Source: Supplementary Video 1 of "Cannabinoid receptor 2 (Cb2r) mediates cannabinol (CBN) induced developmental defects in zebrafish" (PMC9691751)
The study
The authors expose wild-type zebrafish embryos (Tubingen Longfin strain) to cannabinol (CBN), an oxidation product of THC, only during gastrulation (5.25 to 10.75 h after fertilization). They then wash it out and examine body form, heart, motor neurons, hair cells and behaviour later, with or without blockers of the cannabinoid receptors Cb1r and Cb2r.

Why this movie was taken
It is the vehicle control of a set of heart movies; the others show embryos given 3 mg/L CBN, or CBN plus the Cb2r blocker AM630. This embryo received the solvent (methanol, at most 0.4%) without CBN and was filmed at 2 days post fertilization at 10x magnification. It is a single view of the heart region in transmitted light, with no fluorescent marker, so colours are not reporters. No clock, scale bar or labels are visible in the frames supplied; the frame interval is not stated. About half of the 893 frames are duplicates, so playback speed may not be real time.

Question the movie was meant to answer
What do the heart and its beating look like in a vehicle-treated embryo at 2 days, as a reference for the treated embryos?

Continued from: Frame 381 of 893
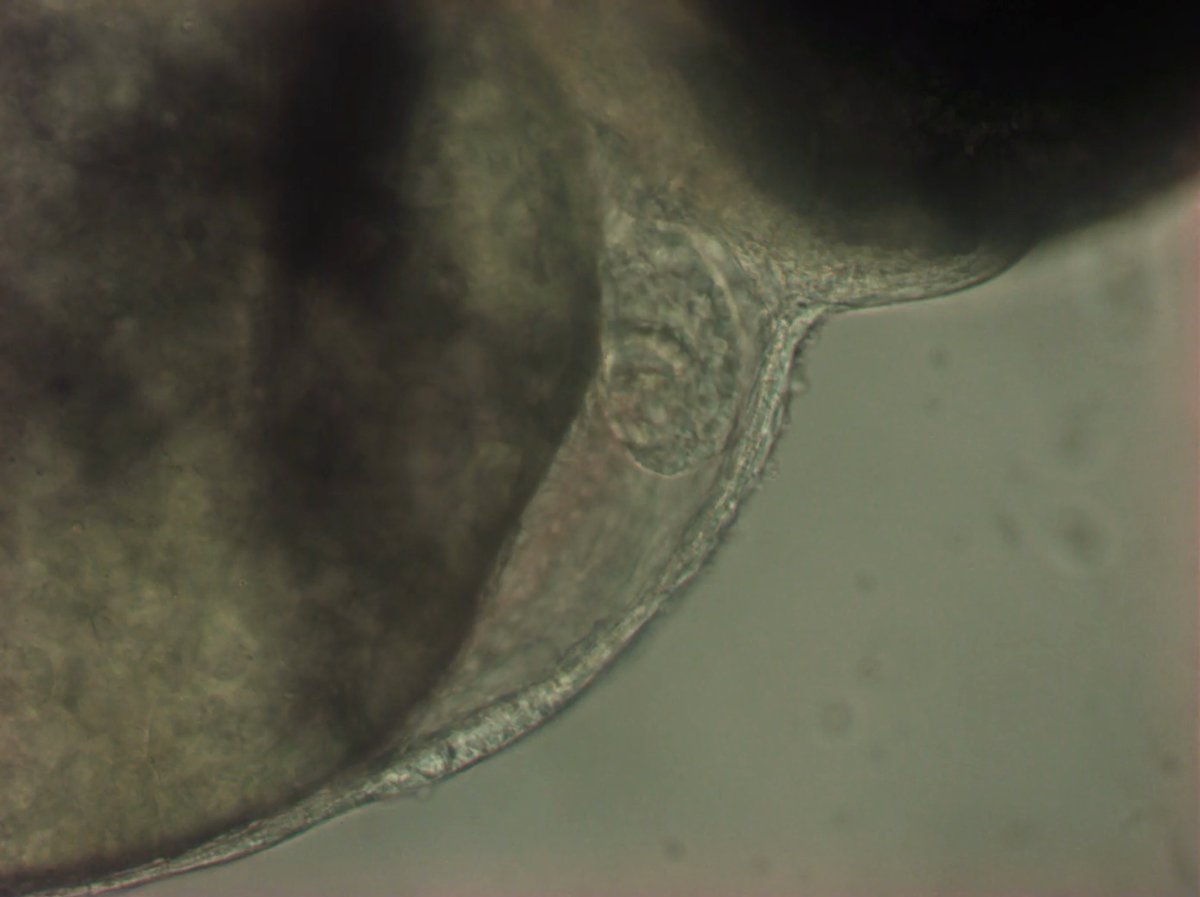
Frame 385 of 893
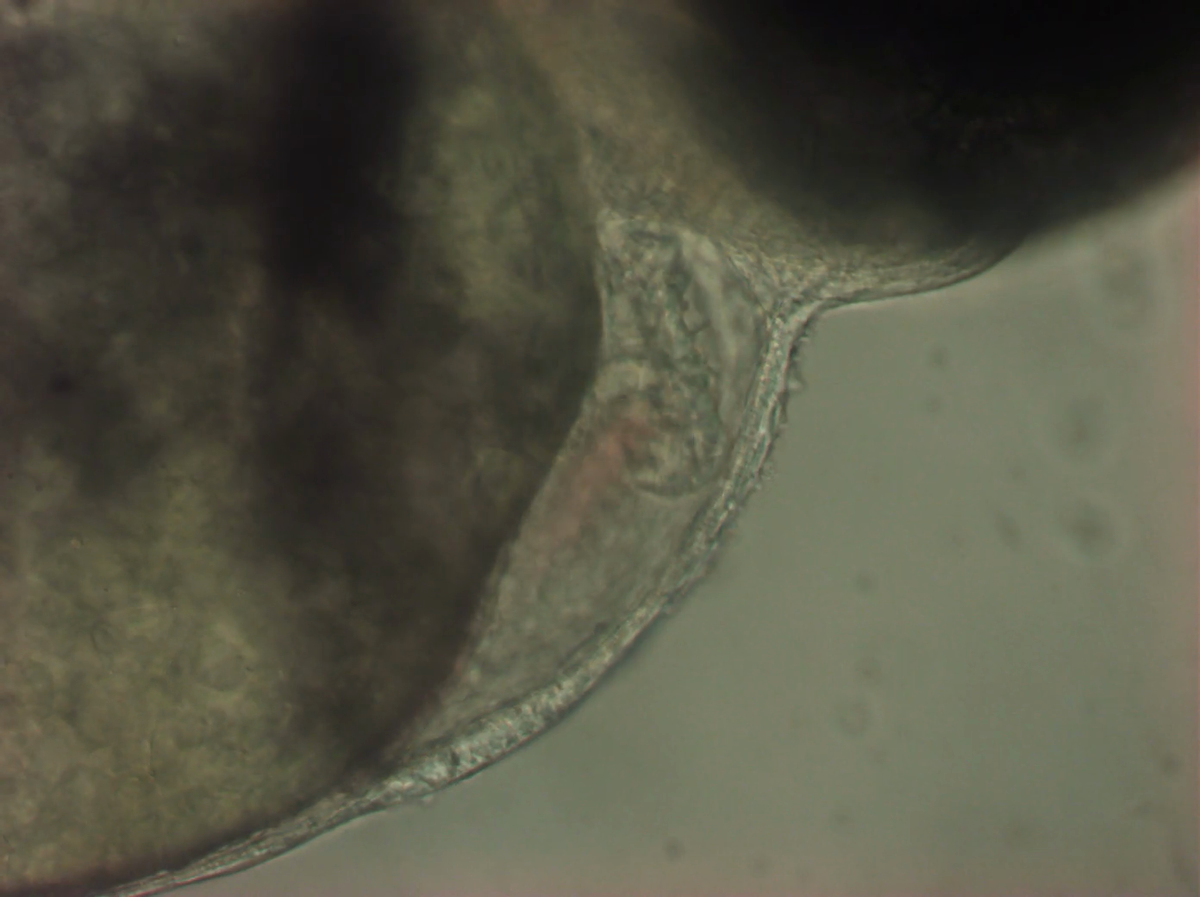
The atrium switches from loading to pushing, while the ventricle is relaxed but has not yet filled. Haemoglobin tint first sharpens into a streak along the yolk, then fades at the venous end and concentrates beside the ventricle's rounded end. That order fits a contraction sweeping from the venous pole toward the canal better than passive filling, although atrial walls remain indistinct.

Over the same few frames the ventricle's rounded end slides toward the inflow, and its compact, cobbled wall lengthens into slack folds with almost no tint inside. Its muscle cells have probably lowered their calcium and let go, while the shortening atrium pulls the junction back over the incoming blood. A brief loss of focus hides the exact moment, and the embryo itself jolts slightly the same way, so part of this slide is not cardiac; the previous beat shows a similar slide without any jolt.

The pale ventricle beside a squeezing atrium also fits a delay at slowly conducting canal muscle, reported in zebrafish from 36 h onward (PMC8558220), which would leave time for filling before ventricular contraction.

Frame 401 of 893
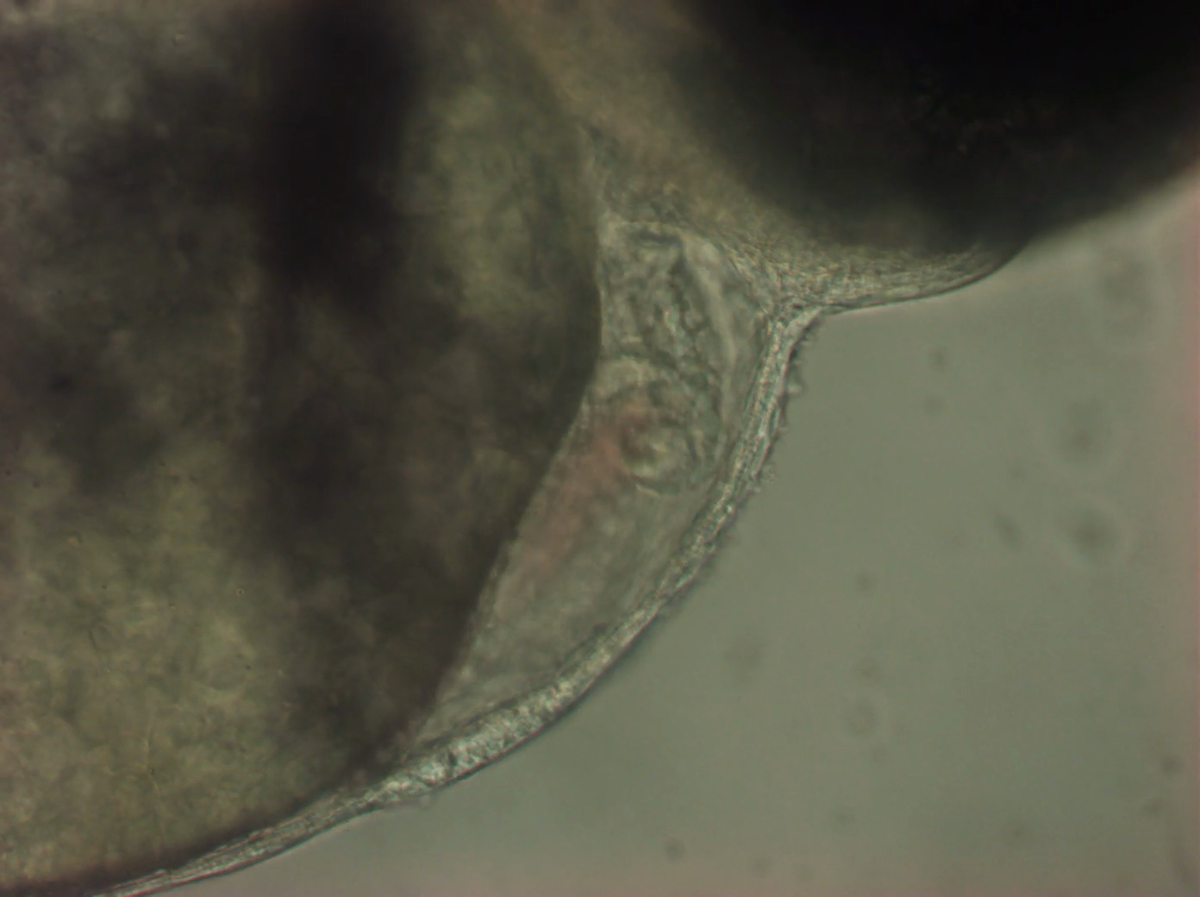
The heart completes one whole beat and returns to almost the phase it started in, with blood gathered in the atrium beside a pale ventricle. The ventricle's rounded end is slightly less drawn toward the inflow than before, so the atrium is probably just starting its squeeze, and the beat may run a little over 16 frames.

The ventricle fills within about three frames as the atrium empties, and is pale and compact again within roughly five more. Its wall then shows the cobbled look of shortened muscle cells before slackening.

Atrial refilling starts early: haemoglobin tint appears at the venous end while the ventricle still holds blood, then lengthens along the yolk until it meets the ring. This order supports venous return over backflow, which should appear first beside the canal. Blood then stops at the ring without visibly entering the relaxing ventricle, probably because swollen endocardial cushions keep the canal shut until atrial pressure opens it, though the cushions are not resolved.

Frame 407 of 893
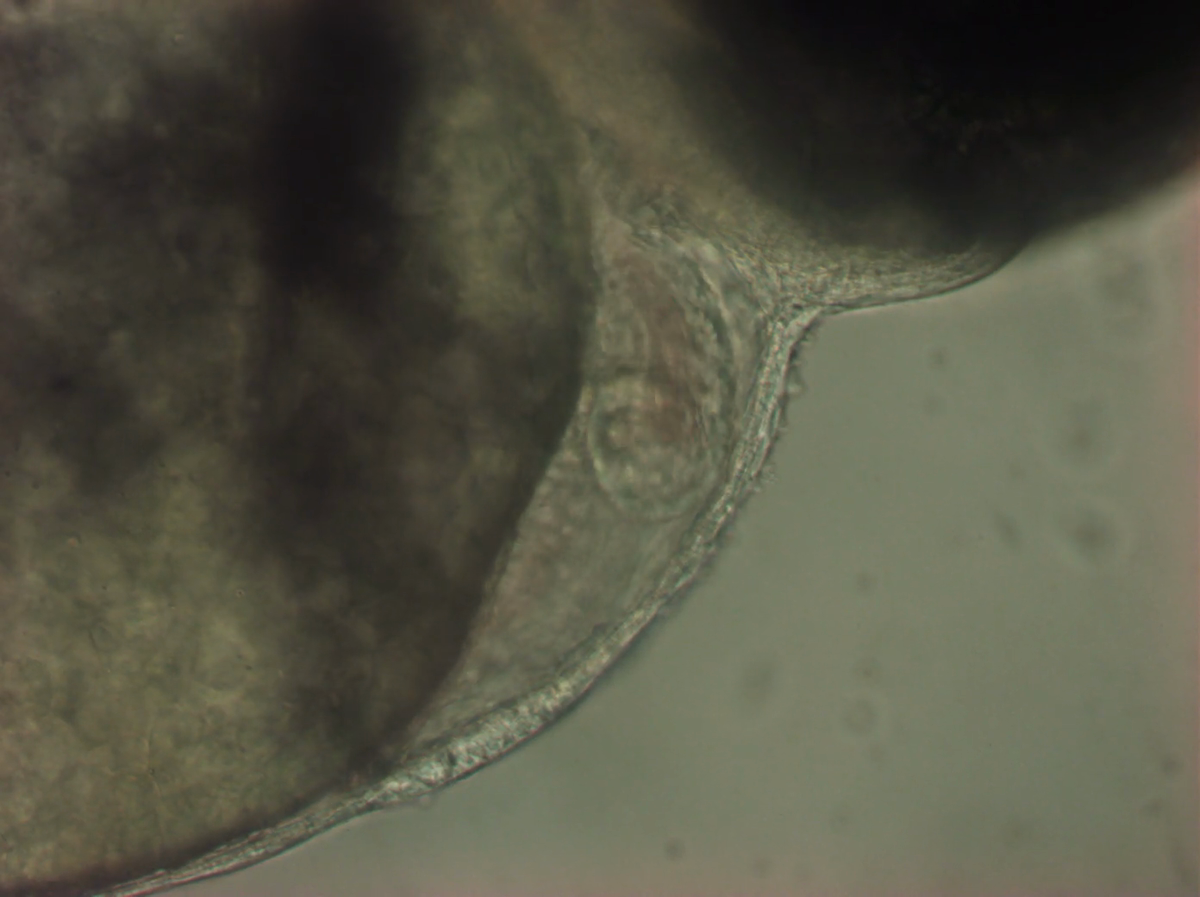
The heart runs from atrial squeeze through ventricular filling into early ejection. Blood beside the canal first moves inside the ring and sends a thin stream headward, then the ventricle becomes a broad, full oval within about one displayed frame. The vacated atrium turns pale and grainy, probably because its contracted muscle cells bunch up, which supports active emptying over passive drainage.

Ejection then starts more gradually. Haemoglobin tint thins on the ventricle's yolk side but persists toward the body wall and head, repeating the earlier clearing pattern. The rounded end has barely withdrawn, so the lumen appears to narrow before the outer outline shrinks much. The shortening muscle is probably thickening inward and pressing cardiac jelly and endocardium toward the lumen, although tilt could contribute.

Faint tint already returns along the yolk, strongest away from the canal, so the relaxing atrium is probably receiving venous blood while the ventricle ejects; no clear backflow is visible.

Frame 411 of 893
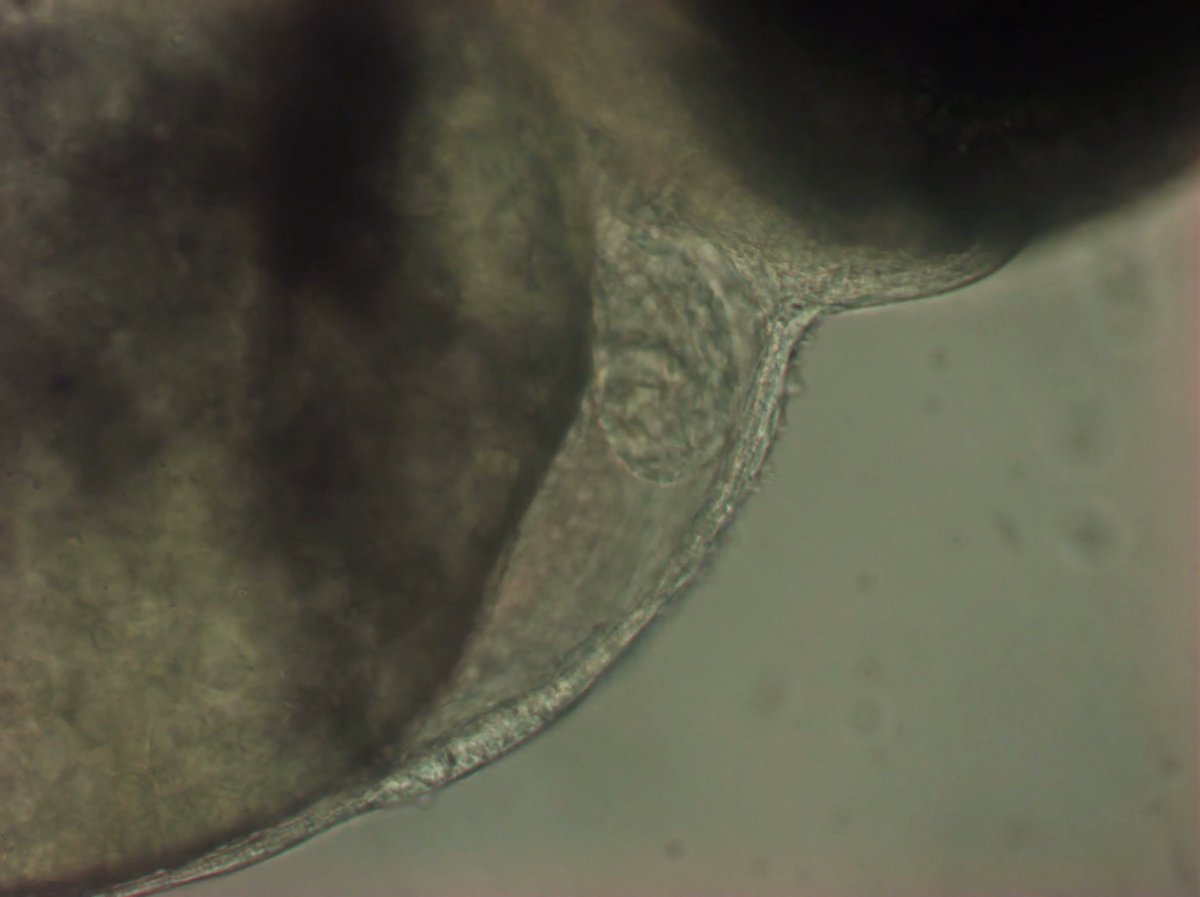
The ventricle completes most of its ejection, clearing from its rounded end toward the head. The rounded end loses its haemoglobin tint in the first displayed step, while the headward part still holds about half of its tint; the rest leaves in the next step, and by the end the chamber is pale throughout. That order again fits blood leaving toward the outflow tract.

The rounded end withdraws headward through both steps, a little less in the second, so the outer wall now catches up with the earlier narrowing of the lumen. The chamber is therefore shortening along its length as well as squeezing inward. Its wall turns cobbled as the lumen empties, which supports bulging, shortened muscle cells, although the folded endocardium and cardiac jelly could add texture.

Meanwhile the atrium keeps refilling: tint along the yolk strengthens toward the venous end, while the side next to the ventricle stays paler. Backflow through the canal should do the opposite, so venous return remains the better explanation.

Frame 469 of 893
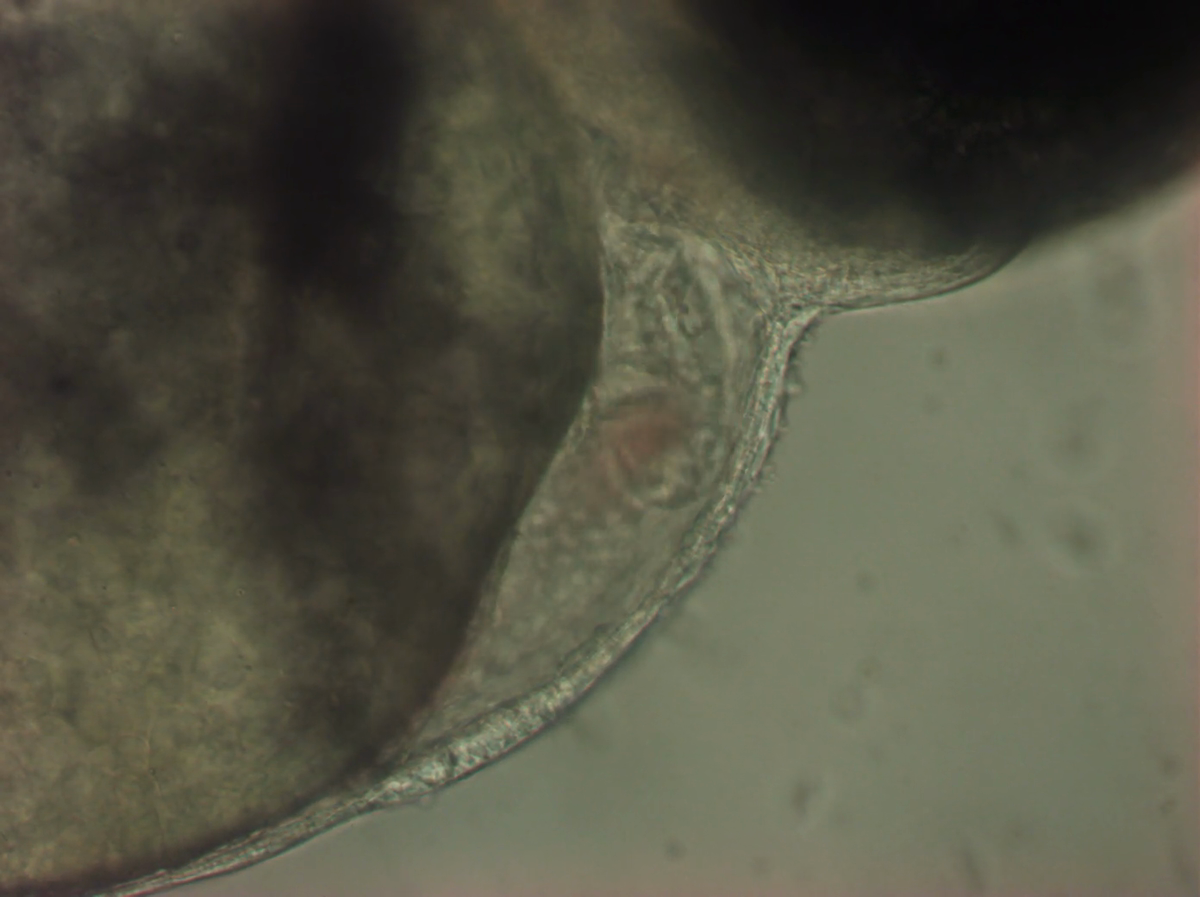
The heart has kept the same rhythm and pumping order. Late ejection recurs about 49 frames after the previous note, as expected for three even beats of slightly more than 16 frames, and the pericardial space stays narrow.

The atrium has now squeezed most of its blood to the canal region. Haemoglobin tint builds slowly along the yolk during ejection, draws into a streak beside the ring, then within about two frames becomes a compact patch inside the ring's outline. The vacated atrium turns pale and grainy, probably as its shortened muscle cells bunch together.

The ventricle's headward part is still pale and slackly folded, so blood has reached the ring before filling the main chamber. In the preceding beat, a patch like this streamed headward before the ventricle filled. The ring therefore probably includes the canal overlapping the ventricle's rounded end, rather than ventricular wall alone, though one view cannot separate their depths.

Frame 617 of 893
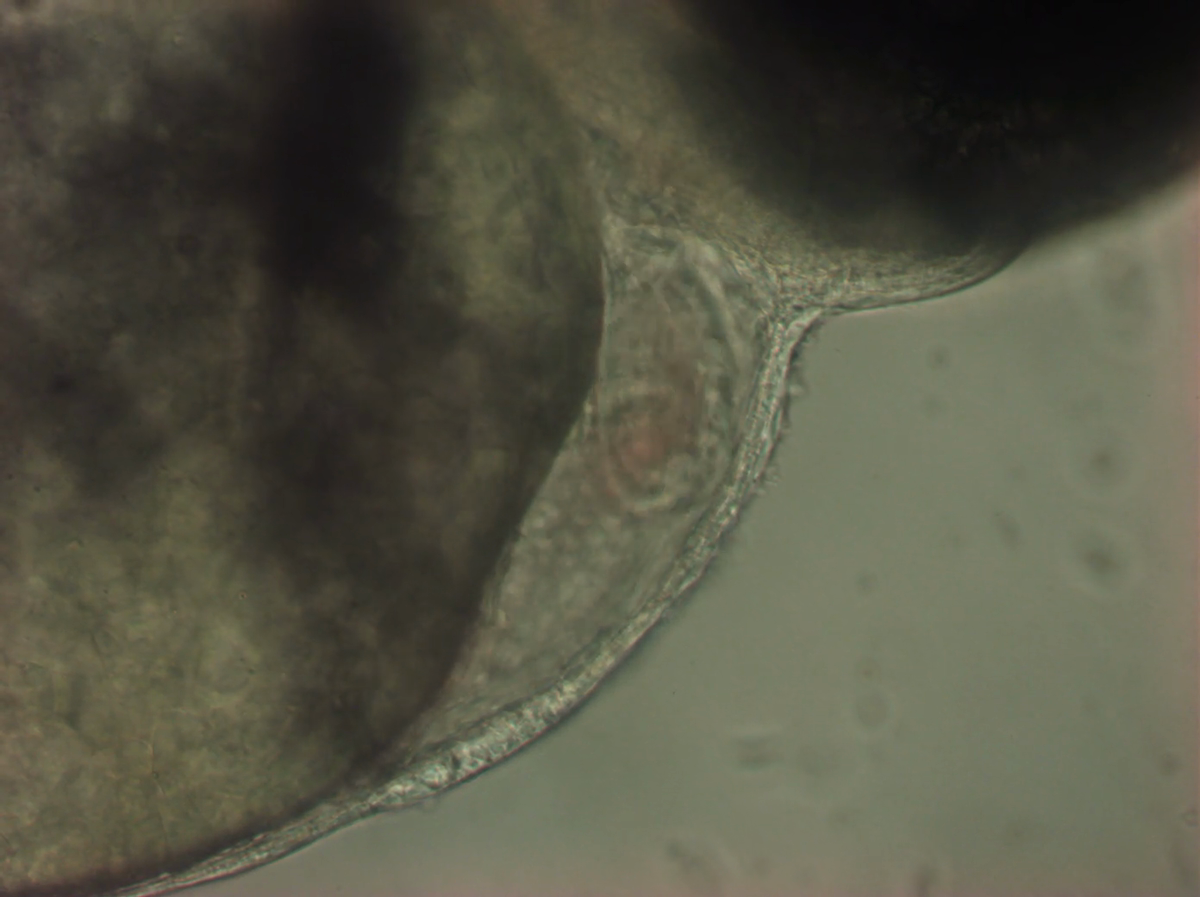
The heart is in the same steady pumping state. It is again filling the ventricle, slightly later in that phase than in the previous note; nine beats of a little over 16 frames would fit the gap, though most were not followed. The pericardial space remains narrow, so there is no sign of failing output backing up as fluid.

In this beat the atrium collects blood slowly, from early ventricular ejection until the ventricle slackens, then empties within about two frames. That contrast again favours an active atrial squeeze over passive drainage. Blood now fills the ring and begins spreading headward, while the vacated atrium is pale and grainy.

A curved fold crosses the ring's headward side even when the ventricle is full, and blood continues past it on the body-wall side. Incoming blood probably enters the rounded end and turns around this fold, perhaps the looped heart's inner curvature or the overlapping canal wall. Valve leaflets remain unresolved.

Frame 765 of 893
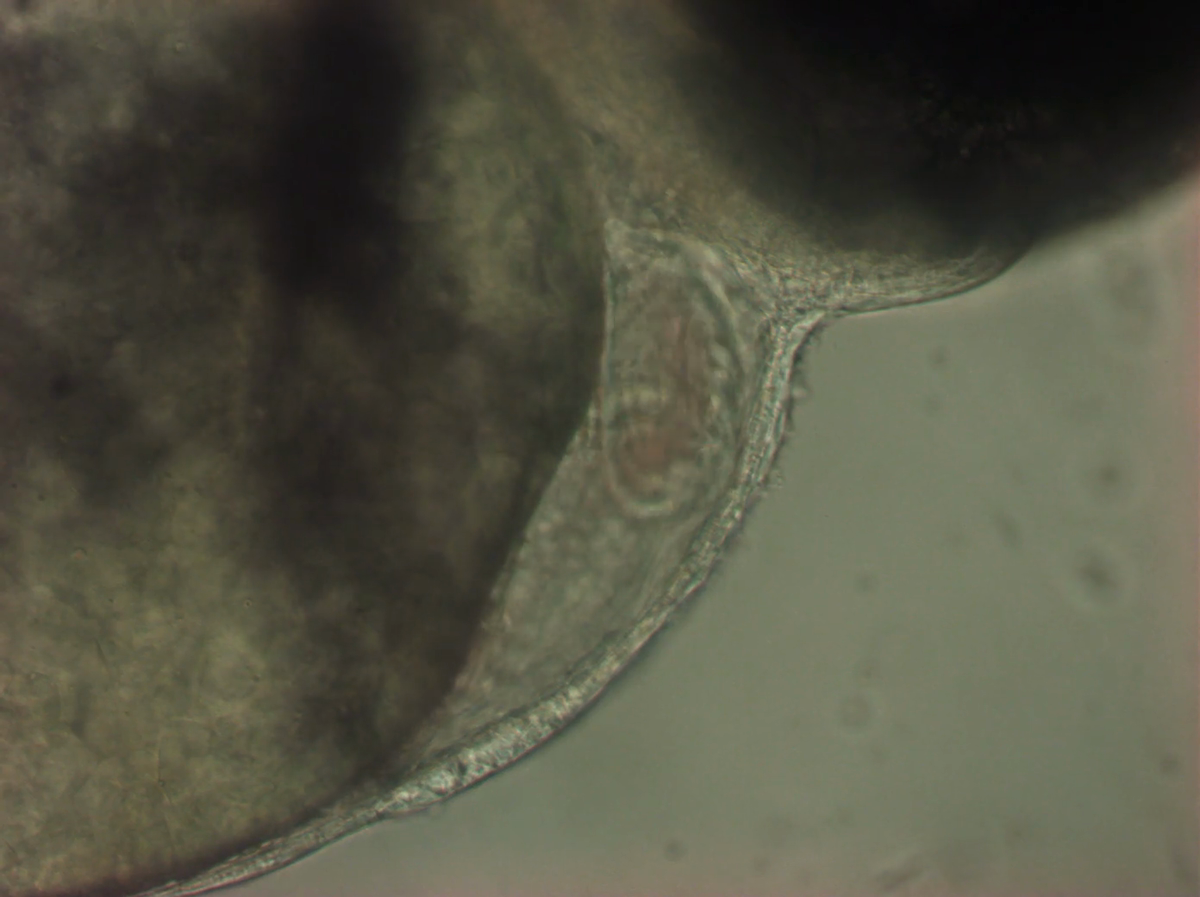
The heart keeps the same rhythm and coordination, and is again filling the ventricle. Nine beats would fit this gap, as they fit the one before, and both times the heart lands slightly later in filling. That small, same-direction drift suggests an evenly firing pacemaker with a beat slightly under 16.5 frames, although most beats were not followed.

In the latest beat, the atrium starts refilling at its venous end while the ventricle still ejects, and then empties within about two frames. Blood has passed through the ring and around the fold, running headward on the body-wall side, which supports the filling path proposed earlier. The atrial region looks smoother when loaded and grainy once emptied, as expected if its muscle cells stretch flat and then bunch up, though focus may contribute.

The pericardial space remains narrow and neither chamber looks progressively enlarged, so output probably still matches venous return in this solvent-only embryo.

